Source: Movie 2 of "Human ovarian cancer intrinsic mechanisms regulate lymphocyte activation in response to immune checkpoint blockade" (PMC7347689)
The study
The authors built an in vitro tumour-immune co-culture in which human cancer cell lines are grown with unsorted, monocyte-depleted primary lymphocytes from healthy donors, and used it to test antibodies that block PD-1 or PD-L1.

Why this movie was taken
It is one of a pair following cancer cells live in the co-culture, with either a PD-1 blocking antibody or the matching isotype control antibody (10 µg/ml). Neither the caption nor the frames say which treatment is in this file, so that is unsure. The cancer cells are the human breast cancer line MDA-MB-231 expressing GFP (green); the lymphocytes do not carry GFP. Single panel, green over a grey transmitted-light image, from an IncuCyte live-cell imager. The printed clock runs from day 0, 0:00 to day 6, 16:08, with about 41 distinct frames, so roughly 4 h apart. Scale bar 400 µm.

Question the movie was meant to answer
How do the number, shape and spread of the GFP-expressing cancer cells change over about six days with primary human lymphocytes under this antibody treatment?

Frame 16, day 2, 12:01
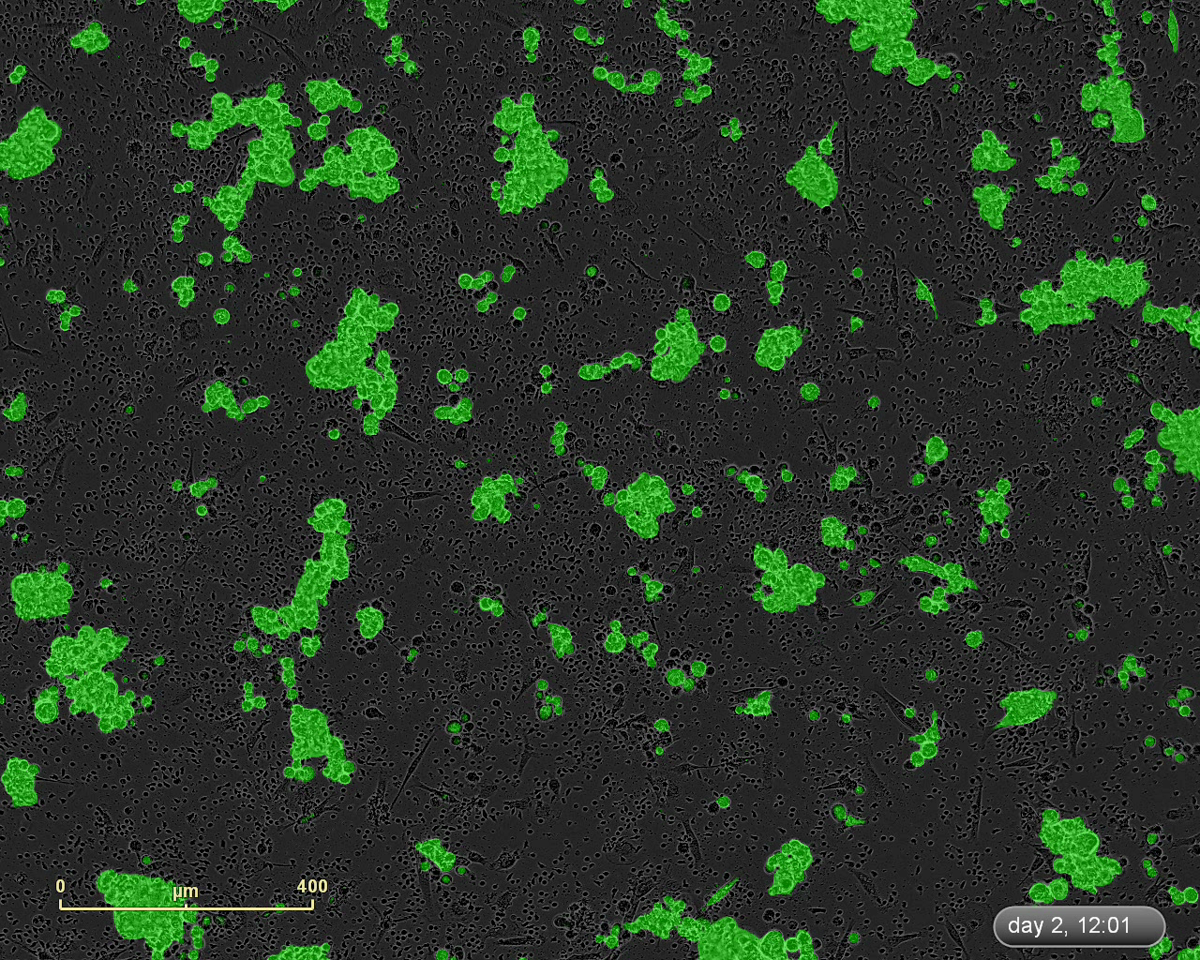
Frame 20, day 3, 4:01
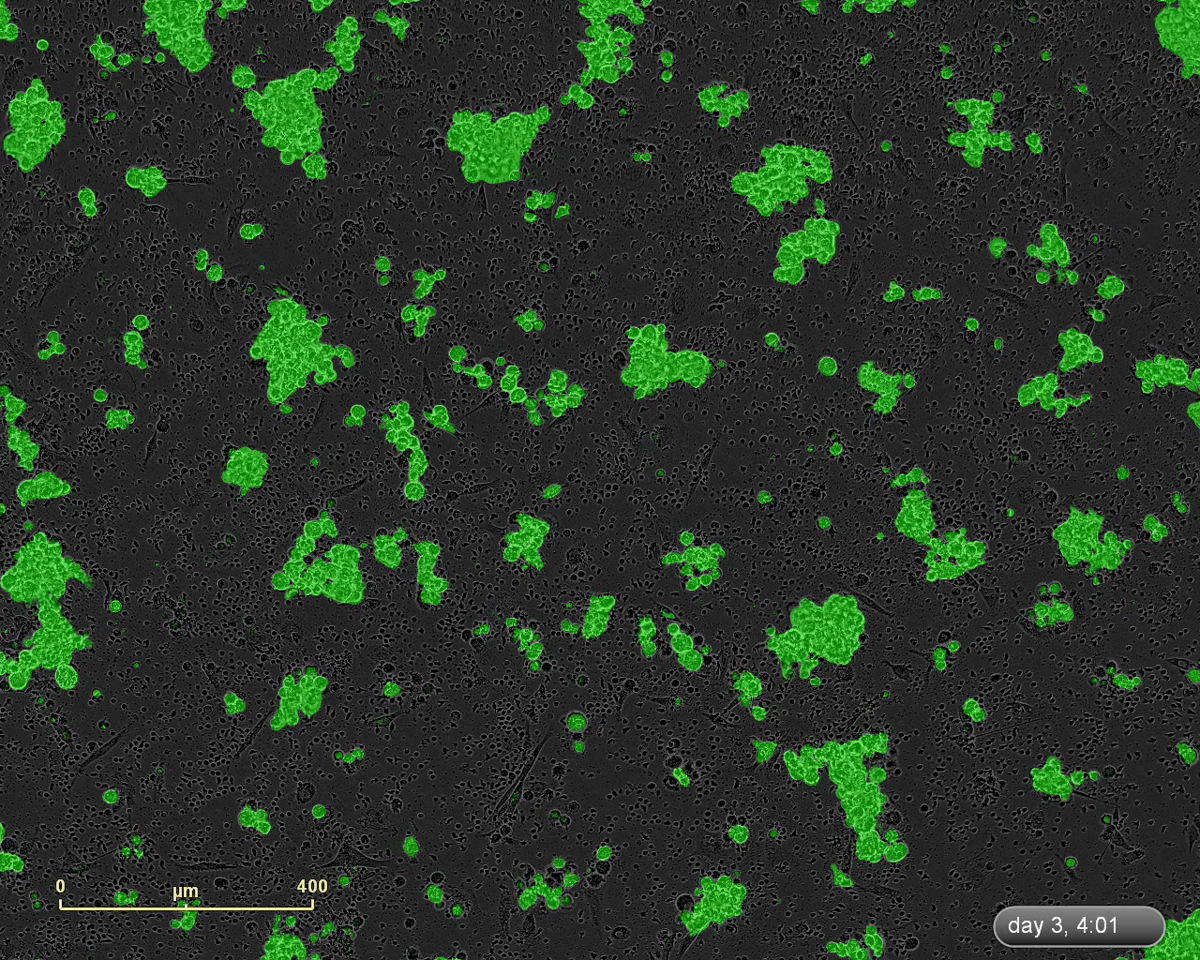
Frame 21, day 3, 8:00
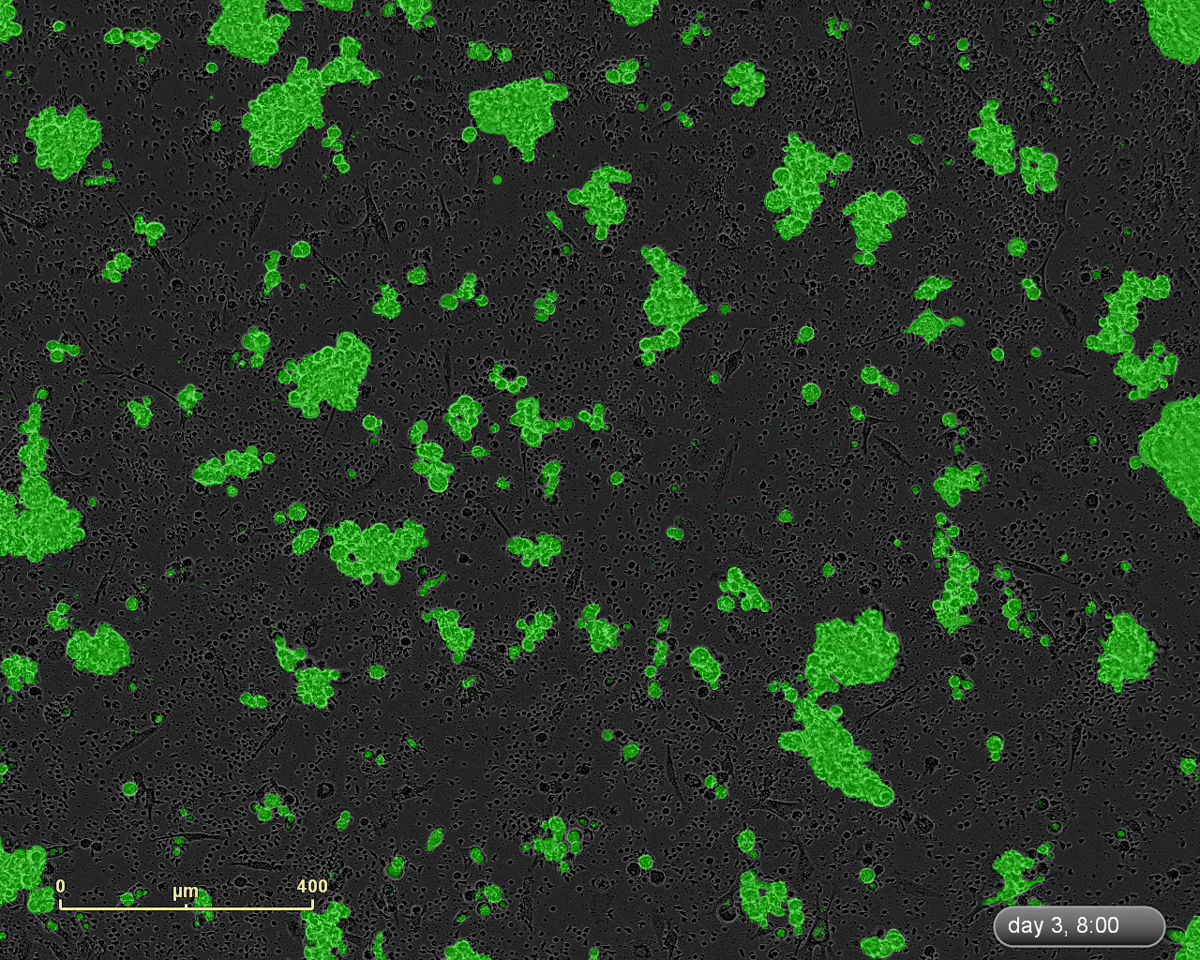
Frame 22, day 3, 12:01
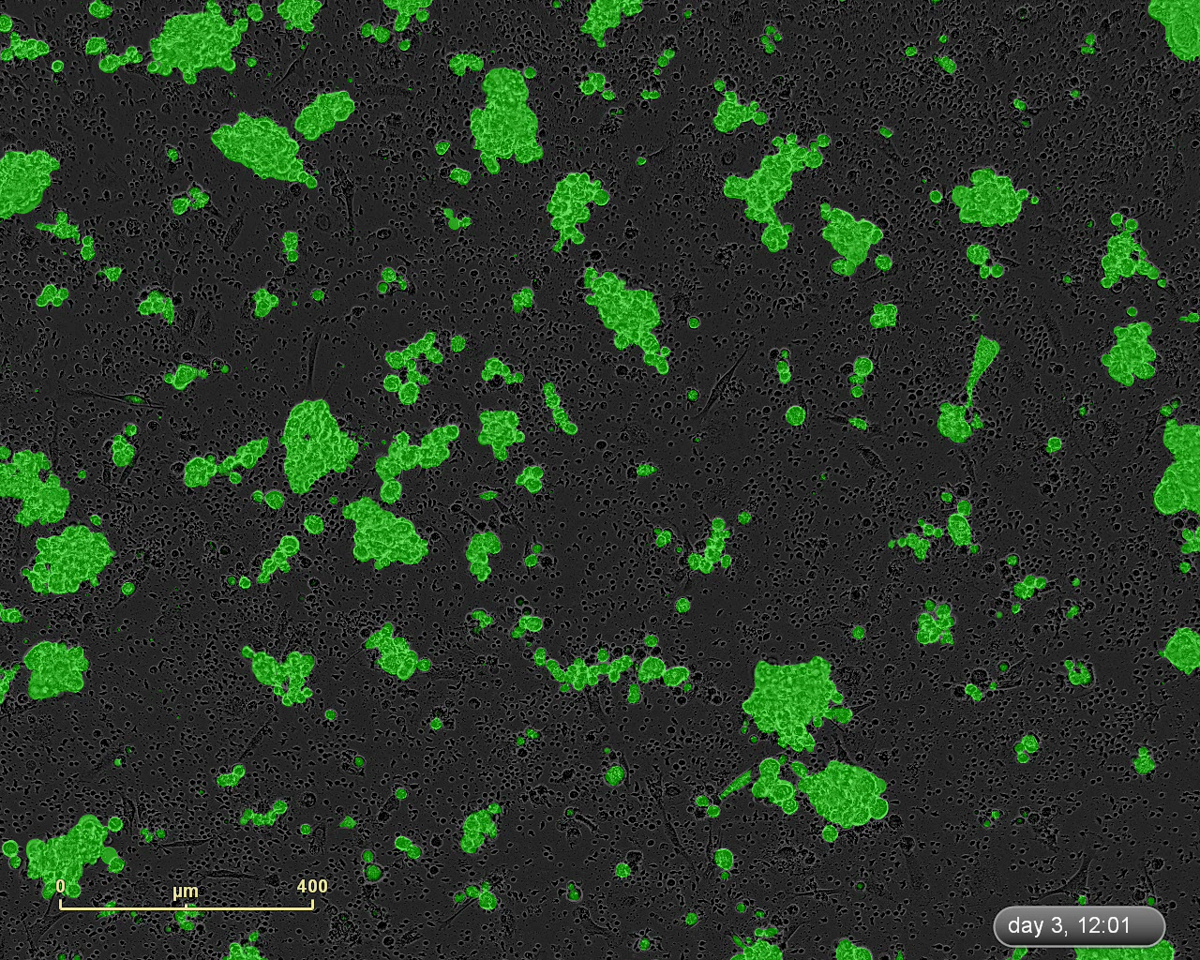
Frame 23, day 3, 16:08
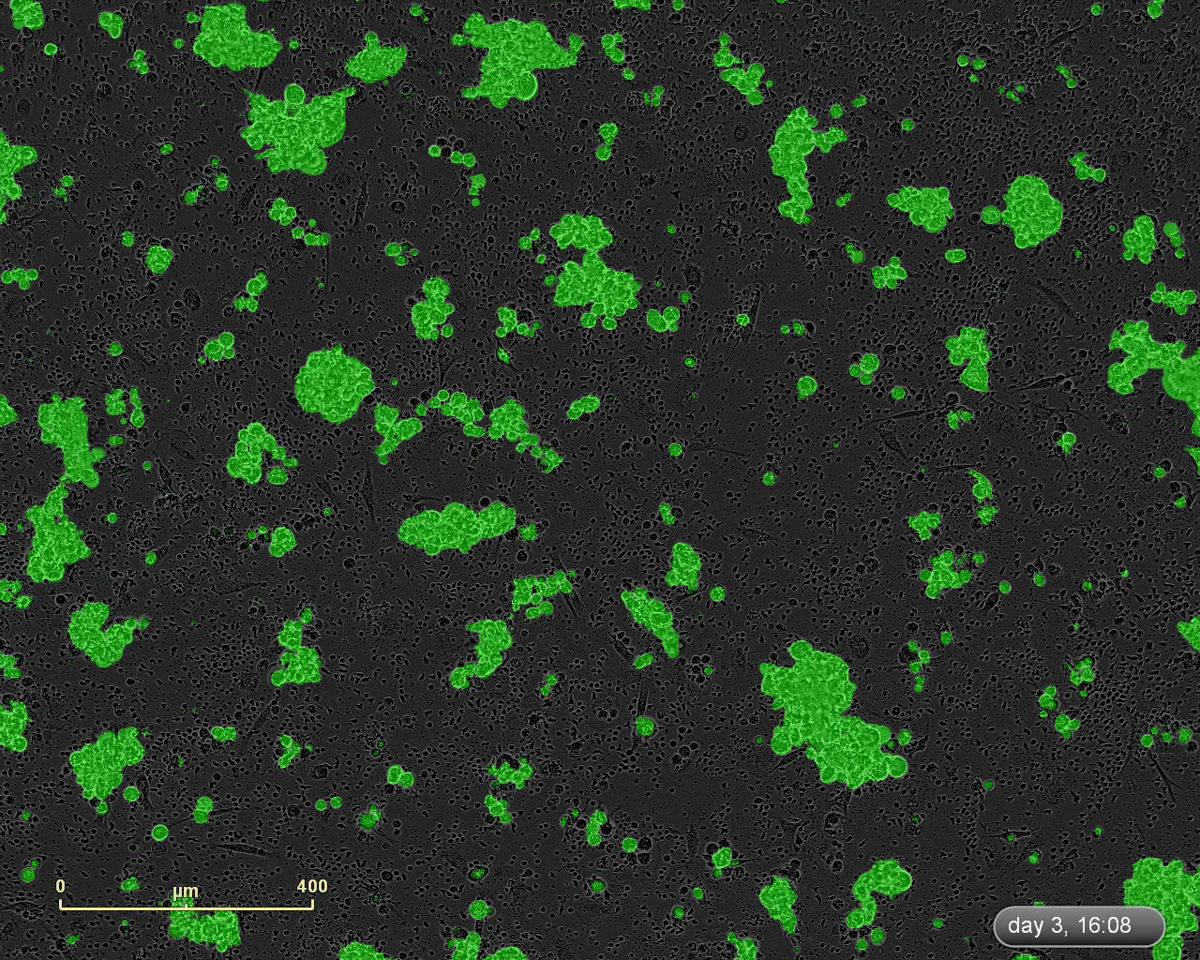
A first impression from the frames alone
Tumour expansion stalls days before most visible lymphocyte enlargement and without lymphocytes massing on tumour. Seen: measurements in the notes show GFP-covered area doubling by day 2, 12:01, then staying nearly level until late day 5. Unlabelled 8-12 µm cells rise mainly from day 3 and more than triple by the end. The paired movie reportedly keeps growing and its enlarged lymphocytes do not increase. Known: activated T and NK cells release interferon-gamma and TNF, which can slow tumour division without contact. Inference: an early soluble, cytostatic phase may precede contact killing, with blasts as a late sign of activation. Alternatives are stacking that hides growth, medium exhaustion, well-to-well differences, or killing that balances division.

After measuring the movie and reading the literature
Tumour area levels off before most lymphocytes enlarge
In one co-culture movie the area covered by green cancer cells nearly stops growing at about day 2.3-2.8, roughly 0.8 day before enlarged lymphocytes become more common and with no crowd of visible lymphocytes beside the tumour, but the paired movie slows in the same order and cells pile up, so an early division block by secreted factors remains untested.

The claim needs a tumour-only movie, nuclear or cell-cycle counts, a transwell or cytokine block, and replicates. None exists here, so an early soluble block on division is untested.

What is seen is narrower. In this one field, green area doubles to 12.2% by frame 16 and stays at 12.1-13.7% to frame 36. The bend is at day 2.3-2.8, depending on the fit. Large unlabelled cells rise from day 3.17, 2.4-fold by the end and in 8 of 8 tiles. The lag is 0.83 day, with an interval of -0.17 to 1.67 that includes zero, and the order holds in only 4 of 8 tiles taken alone. Visible lymphocytes show no excess at tumour edges in 14 of 14 sampled frames; moving 2% of them there would have shown. Two limits remain: cells over or under clusters are hidden, and large dark cells are enriched at edges early and may be GFP-negative tumour cells or lymphocytes.

Several results go against the proposed reading. The paired movie also bends, near day 3, and its large cells rise later, from day 4.17, so the same order appears in 2 of 2 movies. The two fields differ in how far growth falls: main area is 0.58 of the pair at the end. A rough volume proxy rises 1.57-fold while area looks level, because cells pile up and the overlay is saturated. Small green specks, a possible sign of death, bend at the same time as area in this movie and earlier in the other, so restraint before killing is not supported.

The paper already shows lymphocyte dose-dependent flattening of GFP growth and caspase rising from about day 3. It attributes restraint to apoptosis and places lysis after 3 days. Supplementary Fig S3 could not be opened.

Lymphocyte-induced arrest of this line is also in print: mononuclear cells, alone or with anti-PD-1, arrested MDA-MB-231 in G1/S after 24 h (PMC8392578). That makes slowed division plausible, but through contact cultures. Another paper found minimal senescence or apoptosis in this line with TNF plus IFN-gamma.

My reading is clumping plus lymphocyte-dependent net restraint of unknown mechanism. What is left as new is only the timing against lymphocyte size and position, in one field per treatment.

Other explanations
These overlap and do not sum to one.
1. Early soluble cytostasis (about 20% as a main cause). For: lymphocytes alone, and with anti-PD-1, were reported to arrest MDA-MB-231 in G1/S after 24 h (PMC8392578); IFN-gamma was measurable on day 2 in PEA1 co-cultures. Against: that study had direct contact, and proliferation itself did not change significantly with lymphocytes alone or anti-PD-1; MDA-MB-231 showed minimal senescence or apoptosis with high TNF plus IFN-gamma (PMC5955413); specks do not rise later than the area bend; brief dispersed contacts are not excluded.
2. Killing balances division (about 25%). For: speck break at the same time as the area break; lymphocyte dose effect; paper attributes restraint to apoptosis. Against: the speck rise is small until about day 3.5, movie 1 has an early speck break too, and caspase is low before day 3 in Fig 1e.
3. Stacking alone (about 25%). For: proxy up 1.57-fold during the plateau. Against: movie 1 clumps too and reaches 1.7 times the area; main is lower by the proxy as well.
4. Well, field or seeding difference (about 20% for the gap between movies). For: tile slopes vary widely; clusters cross the edge. Against: starting areas match (6.1% and 6.0%).
5. Medium exhaustion (about 5% for the day 2-3 bend). Against: lymphocyte-free wells grow to about day 6 in Fig 1d. It may add to the late level of movie 1.

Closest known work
PMC8392578 (opened at passages), nearest by mechanism: MDA-MB-231 with human blood mononuclear cells; G1/S arrest after 24 h with the cells alone and with anti-PD-1. Same line and type of culture; differs in contact, monocytes not depleted as far as I read, one early time point, no imaging of order or position.
PMC7347689 (source, opened): lymphocyte-limited GFP growth and later caspase are plotted; timing against lymphocyte size and position is not.
PMC7347671 (correction, opened): captions.
PMC5955413 (opened at passages): Th1 cytokine senescence or apoptosis in breast lines; MDA-MB-231 minimal.
PMC7067802 (opened at passages): interferon/STAT1-dependent senescence under checkpoint blockade in mice.
Listings only, not opened: PMC11302986, PMC9103004.
Left as new: only the timing of area against visible lymphocyte enlargement and position, in one field per treatment.

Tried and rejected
My earlier reading that green specks rise after the area bend was wrong: their fitted break coincides with it in main and precedes it in movie 1, so I dropped debris as support for restraint before killing. Speck number per tumour area falls early, then rises, and is not a validated death count. Background drift and threshold choice do not explain the level area. GFP brightness was rejected as a thickness measure because it is saturated. Frames 42-43 repeat frame 41 and were left out. Total lymphocyte number was not read because small detector classes mix with grain. Early large dark cells beside clusters (1.65-2.48 of mean at frames 5-22 of main) may be GFP-negative tumour cells; if they are large lymphocytes, this would go against "no massing". The detector was checked by eye on single crops only. The antibody in this file was not assigned from the growth curve.

